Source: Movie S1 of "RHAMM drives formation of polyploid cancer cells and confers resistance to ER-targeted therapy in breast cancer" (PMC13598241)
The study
The authors work on oestrogen receptor-positive breast cancer cells that have become resistant to the drug fulvestrant. They ask whether the protein RHAMM affects the cell cycle, division and DNA content of these cells, comparing control cells with cells in which RHAMM is knocked down.

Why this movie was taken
It is the control condition of the live cell-cycle imaging. The cells are fulvestrant-resistant MCF7 (MCF7 FulR) carrying a non-targeting control hairpin (shNC), so RHAMM is not knocked down. They express the FUCCI reporter, which labels nuclei: red (mCherry-Cdt1) in G1, yellow (red and green together) at the G1/S transition, green (mVenus-Geminin) in S/G2/M. Fluorescence is merged with phase contrast (grey), which shows cell outlines. Single panel, with black bars at the sides. One image was captured every 30 min; no clock or scale bar is visible in the first and last frames, and the total duration is not stated. Many file frames are repeats (about 60 of 227 are distinct).

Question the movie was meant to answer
How do individual control resistant cells pass through the cell cycle and division, and what are the resulting cells and nuclei like?

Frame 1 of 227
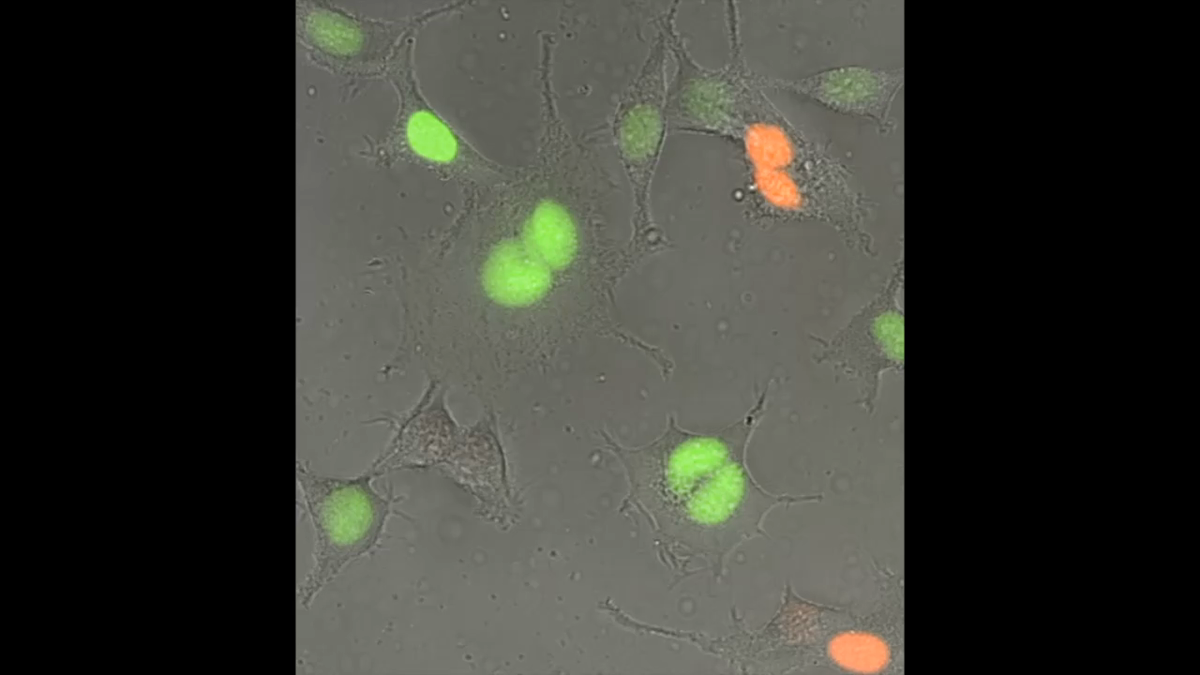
These fulvestrant-resistant MCF7 cells are cycling without synchrony, and several already carry two nuclei although RHAMM is intact. FUCCI reads the ubiquitin ligases that drive the cycle. APC/C-Cdh1 destroys Geminin from late mitosis through G1, letting Cdt1 accumulate and license replication origins; once S phase begins, Cdt1 is degraded and Geminin builds up until anaphase. A normal division should then leave two separate, mononucleate daughters, both back in G1. The movie tests whether the control cells achieve this, as the baseline for RHAMM loss, since RHAMM is known from other work to help organise the mitotic spindle.

Most nuclei here hold Geminin, from faint (probably early S) to strong (probably late S or G2). Two broadly spread cells each contain a pair of large, Geminin-rich nuclei, and another cell has a Cdt1-positive pair in G1. Matching phase within each pair fits nuclei sharing one cytoplasm. They probably arose from earlier failed cytokinesis, though cell fusion or a deeply lobed nucleus is possible, and FUCCI does not measure DNA content. Below the largest cell, two touching cells show only faint Cdt1 signal; they are probably sisters in early G1, but their division preceded this frame. No cell is rounded for mitosis yet.

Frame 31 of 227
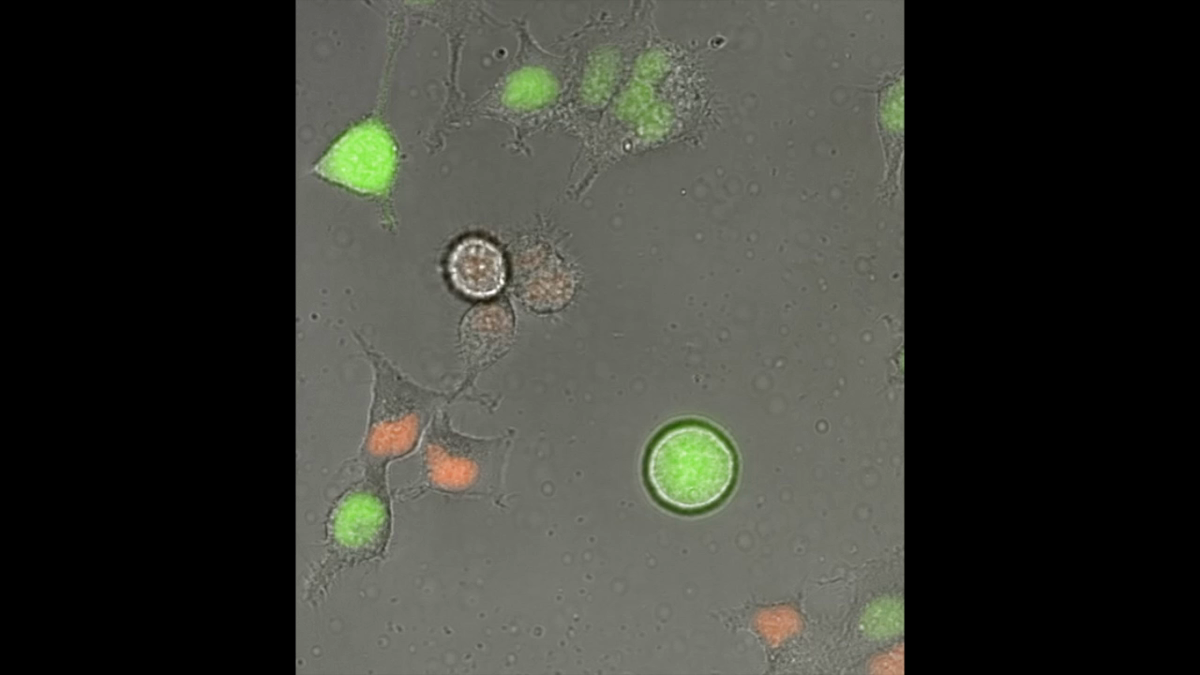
The largest binucleate cell has gone through an abnormal mitosis that split it four ways, and two of the four bodies have already rejoined. Its Geminin spread from the paired nuclei through the rounding cell, as expected when nuclear envelopes break down, and stayed high over four images (about 1.5 to 2 h). Geminin then vanished within one image, consistent with APC/C activation at anaphase, leaving four bodies that met at one point, one of them bright-edged and blebbing. Half an hour later the two neighbouring flatter bodies share one outline holding two nuclear patches, so three touching cells remain, all with faint Cdt1 (early G1), and one is probably binucleate. In other cells, multipolar divisions into two to four daughters are often followed by their fusion [PMC4891019]. The likely cause is a multipolar spindle built from extra centrosomes inherited with the doubled nuclei, but spindles are unlabelled.

The second binucleate cell has now rounded with Geminin throughout, so it too is in mitosis, and the bright mononucleate cell is just entering, its Geminin spilling into the cytoplasm. The presumed sisters gained Cdt1, supporting their early G1 assignment. The Cdt1-positive pair has lost Cdt1 and gained Geminin together, entering S phase under shared cytoplasmic control; its nuclei now look multilobed.

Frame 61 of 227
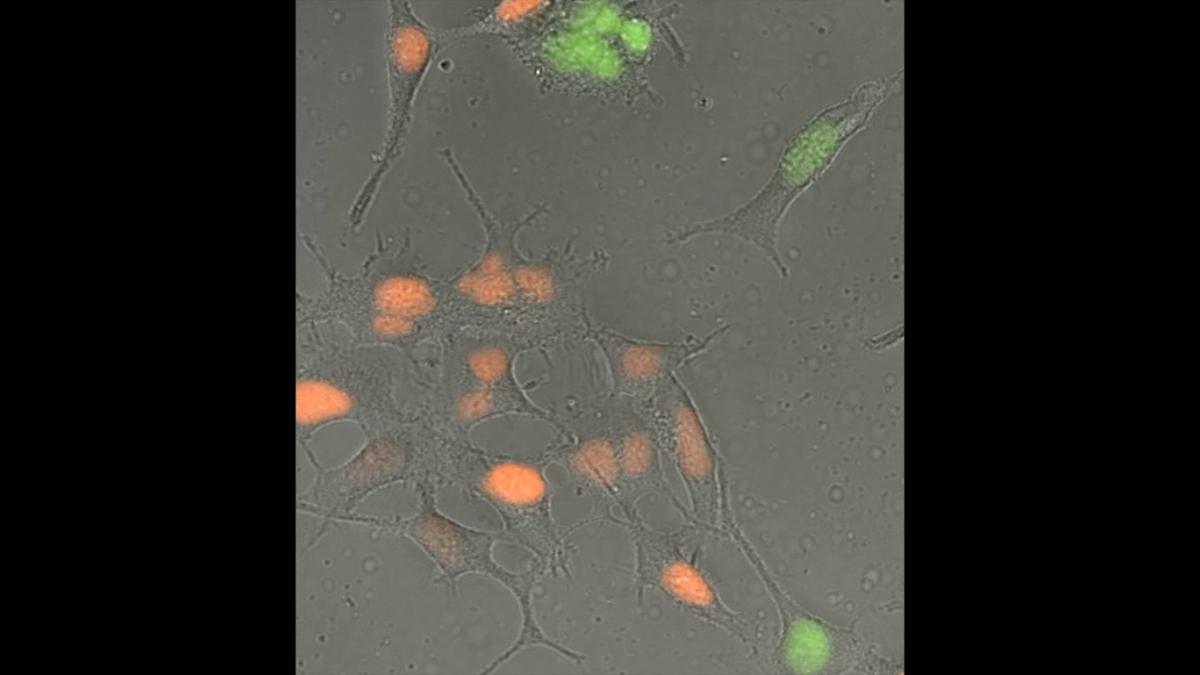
The second binucleate cell has repeated the abnormal outcome: its Geminin disappeared as it left mitosis, the cell bulged on several sides, then separated into three daughters now gaining Cdt1 in G1. One daughter contains two nuclei. Two such divisions from binucleate mothers strengthen the case for extra centrosomes and multipolar spindles, though neither is labelled. By contrast, the mononucleate cell beside the presumed sisters rounded, lost Geminin and made two daughters with faint Cdt1, showing that ordinary bipolar division also works here. The bright mononucleate cell also divided, probably leaving the two Cdt1-positive cells near the multilobed cell.

The first trio has spread and gained Cdt1, but their nuclei are now lobed or split; one has two lobes joined by a narrow bridge. Uneven chromosome segregation probably shaped them. The multilobed cell has gained Geminin without dividing. A shrunken, blebbing Geminin-positive cell reached it and is no longer distinct; attachment, engulfment or death cannot be separated.

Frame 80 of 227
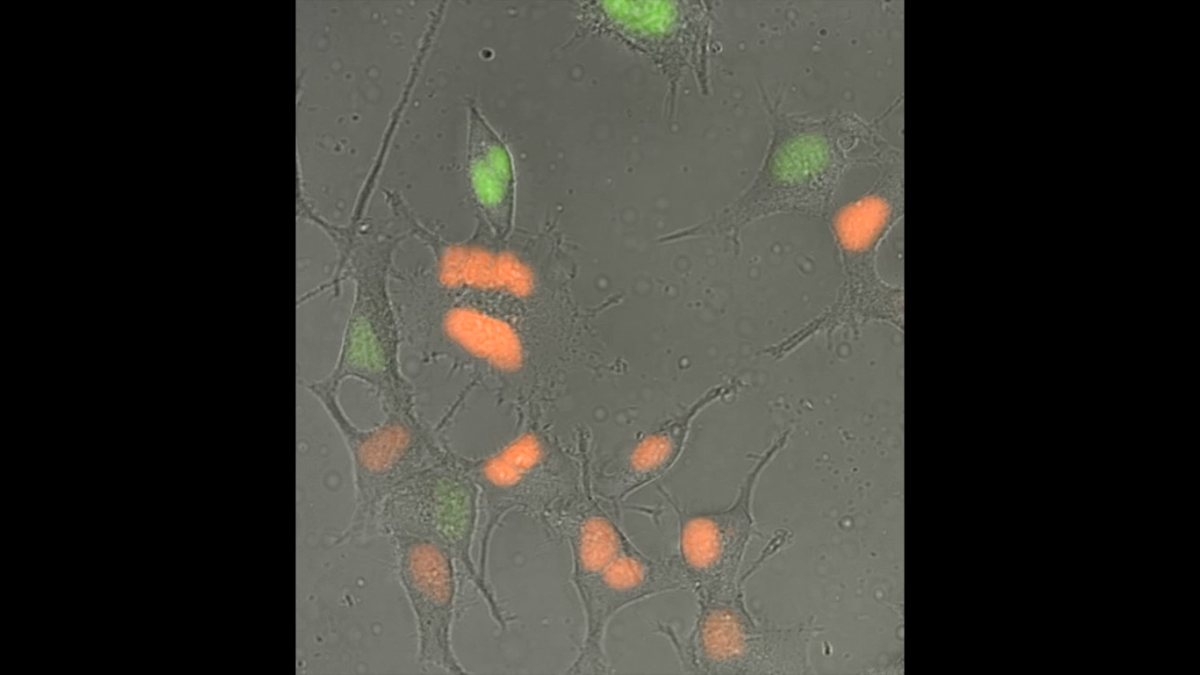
Two of the three daughters from the first abnormal division have probably re-fused, giving back a binucleate cell. Their lobed, Cdt1-positive nuclei moved together over several images and now lie stacked in one broad cytoplasm with no visible boundary between them. Incomplete abscission could leave a cytoplasmic bridge that reopens, so their earlier separation may not have been final; close overlap is not excluded. The third daughter remains apart, its two nuclear lobes drawn together. Cdt1 has risen in all three, so they are still in G1.

The presumed sisters have entered S phase about one image (30 min) apart, each passing through a brief double-positive state before Cdt1 disappeared and faint Geminin remained. Such close timing supports their shared origin. The binucleate daughter of the second trio stays in G1, with Cdt1 rising in both nuclei.

The blebbing Geminin-positive cell was probably neither engulfed nor dead: a cell with a bilobed nucleus left the multilobed cell, contracted and blebbed, then respread, keeping Geminin and so not dividing.

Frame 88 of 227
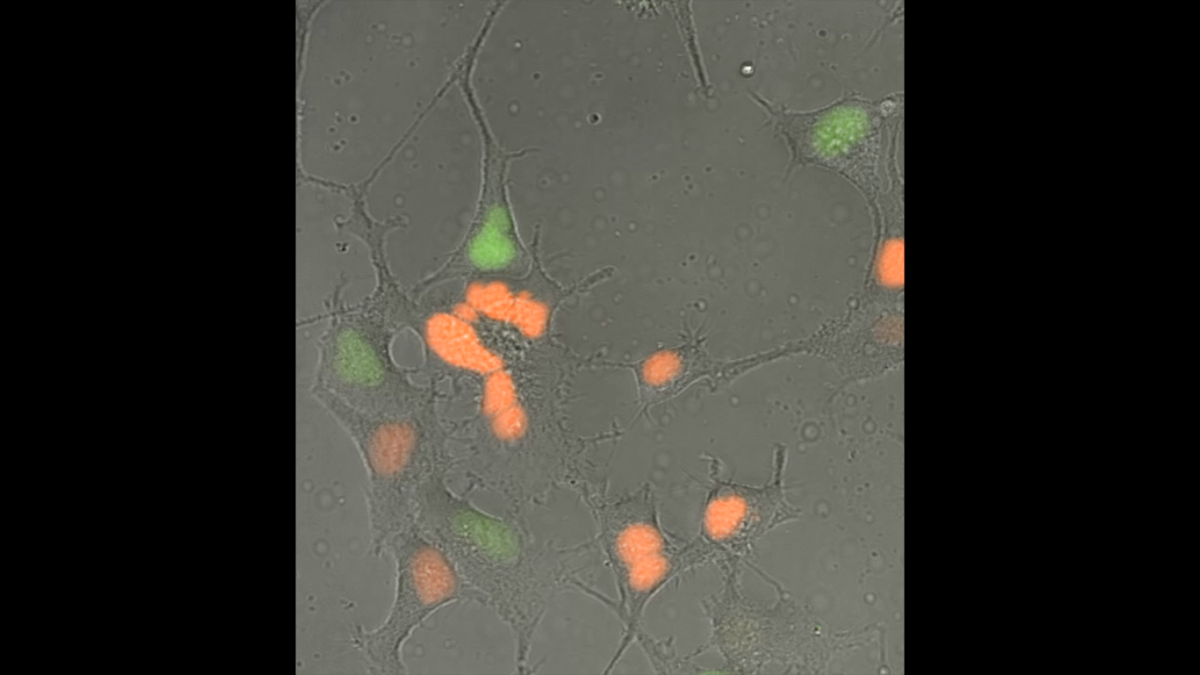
All three daughters of the first abnormal division have now probably re-merged, turning a four-way mitosis into one multinucleate cell. Over two images (about 1 h), the third daughter's bilobed nucleus moved up until it touched the pair, and no boundary remains between them in the broad cytoplasm. This supports incomplete abscission, with persisting bridges reopening, though true fusion or tight overlap remains possible without a membrane marker. If they have merged, the cell has regained its mother's whole DNA content, now split among irregular nuclei. These curve around a granular region, perhaps gathered by microtubules around clustered centrosomes. The upper nucleus has become more lobed, with small fragments beside it. All parts keep strong Cdt1, so this cell remains in G1.

A mononucleate cell near the second trio's binucleate daughter entered S phase: Cdt1 fell within an hour, passing through weak double labelling to barely detectable Geminin. The binucleate daughter stays in G1, its nuclei pressed together. The respread bilobed cell keeps Geminin and still has not divided.

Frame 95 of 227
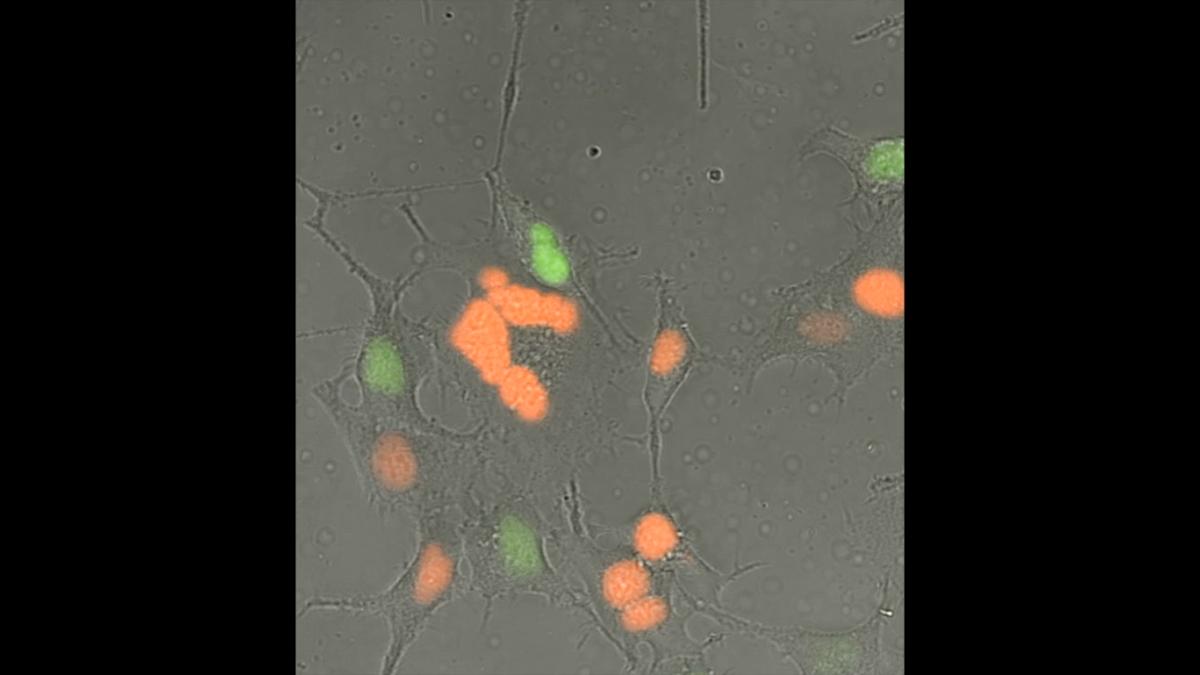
The merged cell from the first abnormal division is behaving as one unit, which strengthens the re-fusion reading. Its Cdt1-positive nuclei shift and reshape together while staying wrapped around the same granular region, as expected if one microtubule and centrosome array holds them in a shared cytoplasm. They remain in G1.

The second trio may now be repeating this. A neighbouring Cdt1-positive cell, probably a sister of the binucleate daughter, has moved over about two images until its nucleus lies against the pair. The boundary between them is unclear, so this could be a reopened cytoplasmic bridge or only contact. The pair briefly overlapped into one mass, then separated again, supporting two distinct nuclei.

The cell that recently lost Cdt1 now shows faint nuclear Geminin, supporting its S-phase entry, and Geminin is slightly stronger in the presumed sisters. The bilobed Geminin-positive cell has elongated and slid along the merged cell, still undivided.

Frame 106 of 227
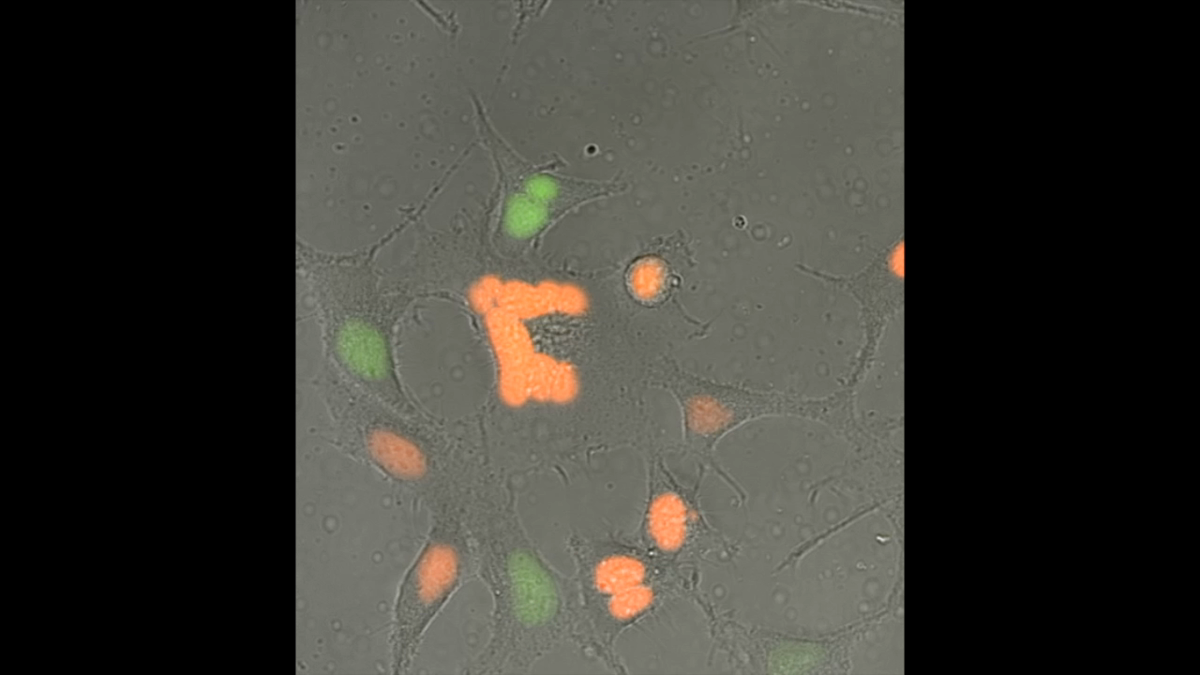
The slender Cdt1-positive cell beside the merged cell, which is the third and smallest daughter of the second abnormal division, has lost its shape but is not dividing. It first lost the long process linking it to its sisters, then rounded within the last image step. A cell rounding for mitosis should hold Geminin, but its nucleus keeps strong Cdt1 without clear Geminin, so detachment, contraction or early death is more likely. The earlier blebbing cell respread, so this could reverse.

In the second trio, the neighbouring nucleus has not joined the binucleate pair. The gap between them persists, which weakens the suggestion of re-fusion. A small Cdt1-positive body beside that nucleus may be a micronucleus, perhaps from a missegregated chromosome.

The merged cell's nuclei have tightened into one angular, multilobed bracket around the granular region, still in G1. Above it, the Geminin-positive cell has retracted its long processes and spread, its two nuclear lobes rounder but still touching, without dividing. A dim Cdt1-positive cell has migrated toward the merged cell while gaining some Cdt1, probably progressing through G1.

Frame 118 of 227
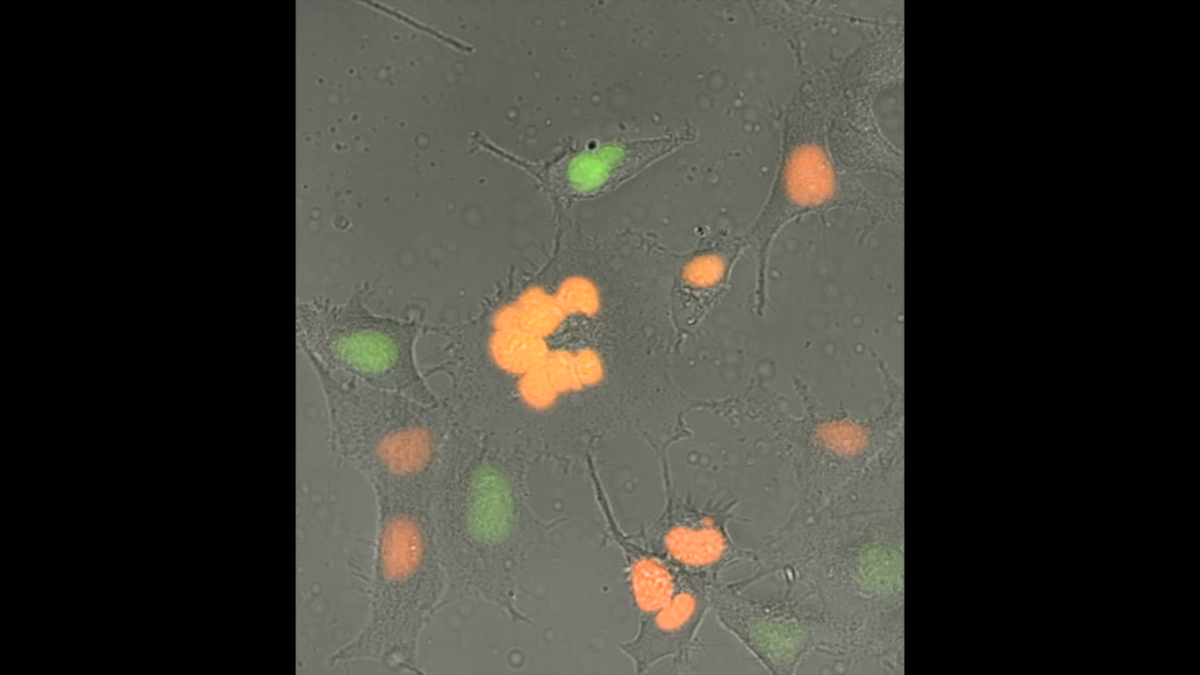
The merged cell is now reaching the G1/S transition as a unit. Over about three images (1.5 h), Geminin has joined Cdt1 in every nuclear lobe at a similar pace, which means APC/C-Cdh1 is being switched off while Cdt1 has not yet been destroyed. This shared timing is the best evidence so far for one cytoplasm, with common Cdk and ubiquitin-ligase activity reaching all the nuclei. Thus a failed division has not stopped this cell from committing to another round. The lobes have also become rounder and more distinct around the granular centre.

The rounded Cdt1-positive cell was not dying: it respread within one image, and its smaller nucleus is also gaining Geminin. Its rounding was therefore a reversible contraction before S phase.

In the second trio, the small Cdt1-positive body has travelled with its nucleus, strengthening the micronucleus reading; the binucleate pair drew apart and came back together, still in G1. The bilobed Geminin-positive cell has migrated away, undivided. The dim Cdt1-positive cell has also moved off, still in G1.

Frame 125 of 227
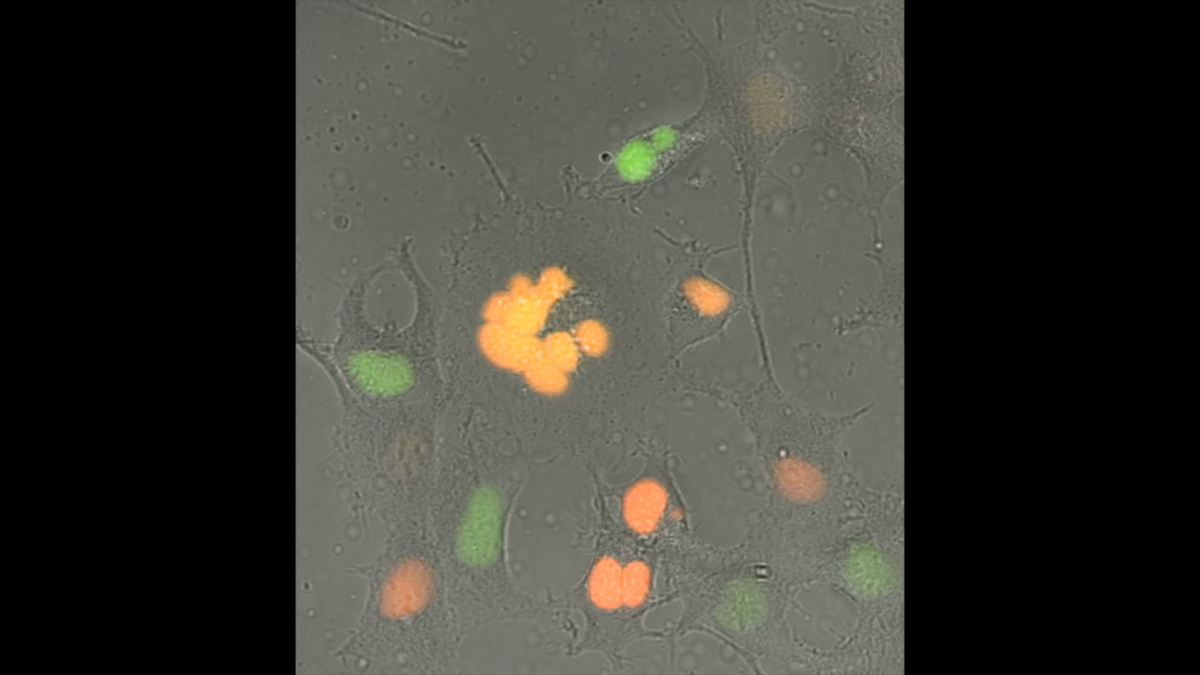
Two mononucleate cells are entering S phase: one lies between the two Geminin-positive presumed sisters, the other beyond the small respread cell. In both, Cdt1 falls stepwise over two images (about 1 h) to a trace, consistent with rapid ubiquitin-driven degradation as DNA replication starts. Geminin is barely detectable so far.

The merged multinucleate cell differs: its nuclei gain slightly more Geminin but still hold strong Cdt1, so its double-positive state has lasted longer. Its larger Cdt1 pool may take longer to clear, or S-phase entry may be slower; FUCCI cannot separate these. One lobe has swung away from the rest and is at most narrowly joined, so some lobes may be separate nuclei. The respread small cell also remains double-positive.

The bilobed Geminin-positive cell's lobes overlapped, then drew apart into a large and a small body, favouring two unequal nuclei; it has not divided. The second trio's nuclei stay in G1, the probable micronucleus now further from its nucleus.

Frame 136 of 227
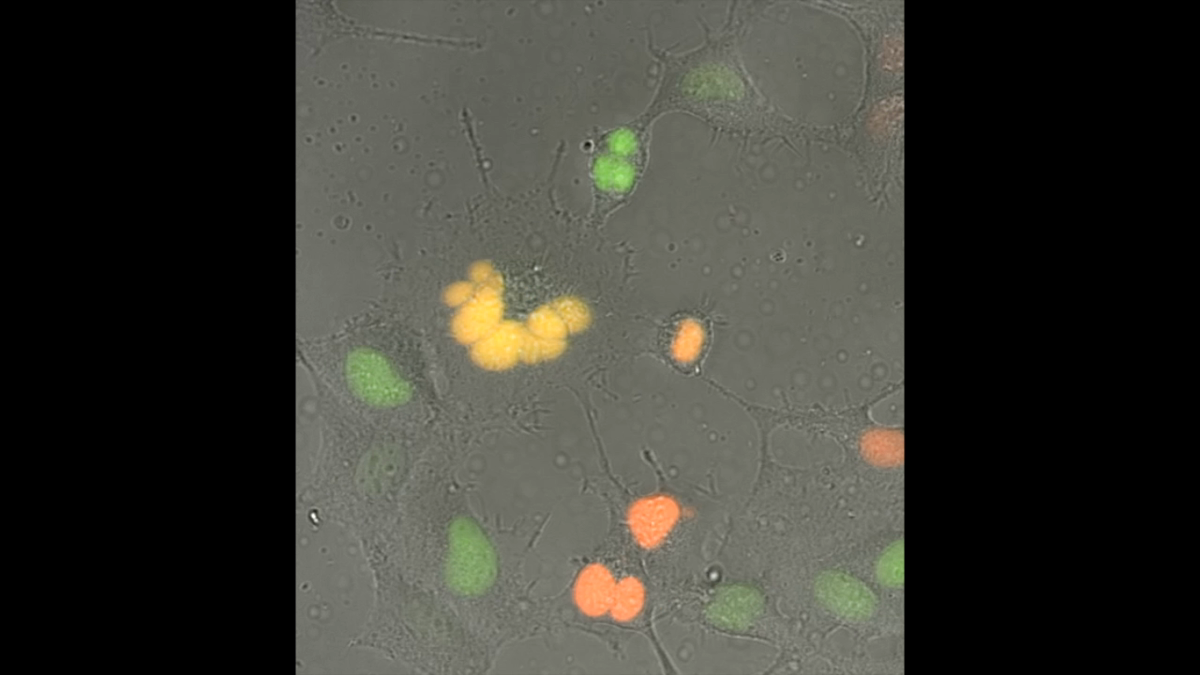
The merged multinucleate cell is moving further into the G1/S transition, but slowly. Over about 1.5 h, Geminin rises relative to Cdt1 in its nuclei, so APC/C-Cdh1 is probably largely off, yet persistent Cdt1 suggests that replication-coupled destruction is incomplete. The two small upper lobes lag, keeping relatively more Cdt1, which qualifies the earlier note of a similar pace in every lobe. As they share one cytoplasm, they may be separate small nuclei with weaker import or delayed replication. The lobes have opened into an arc, and the outlying one again touches its neighbour.

By contrast, the mononucleate cell beside the lower presumed sister lost most Cdt1 within about an hour, leaving very faint Geminin: rapid S-phase entry. The two cells that entered earlier now show clearer Geminin.

The small double-positive cell has contracted and rounded again without dividing, its nucleus unchanged in phase. The bilobed Geminin-positive cell briefly showed three lobes and has also contracted; its Geminin stays nuclear, so it is not yet in mitosis. The second trio remains in G1.

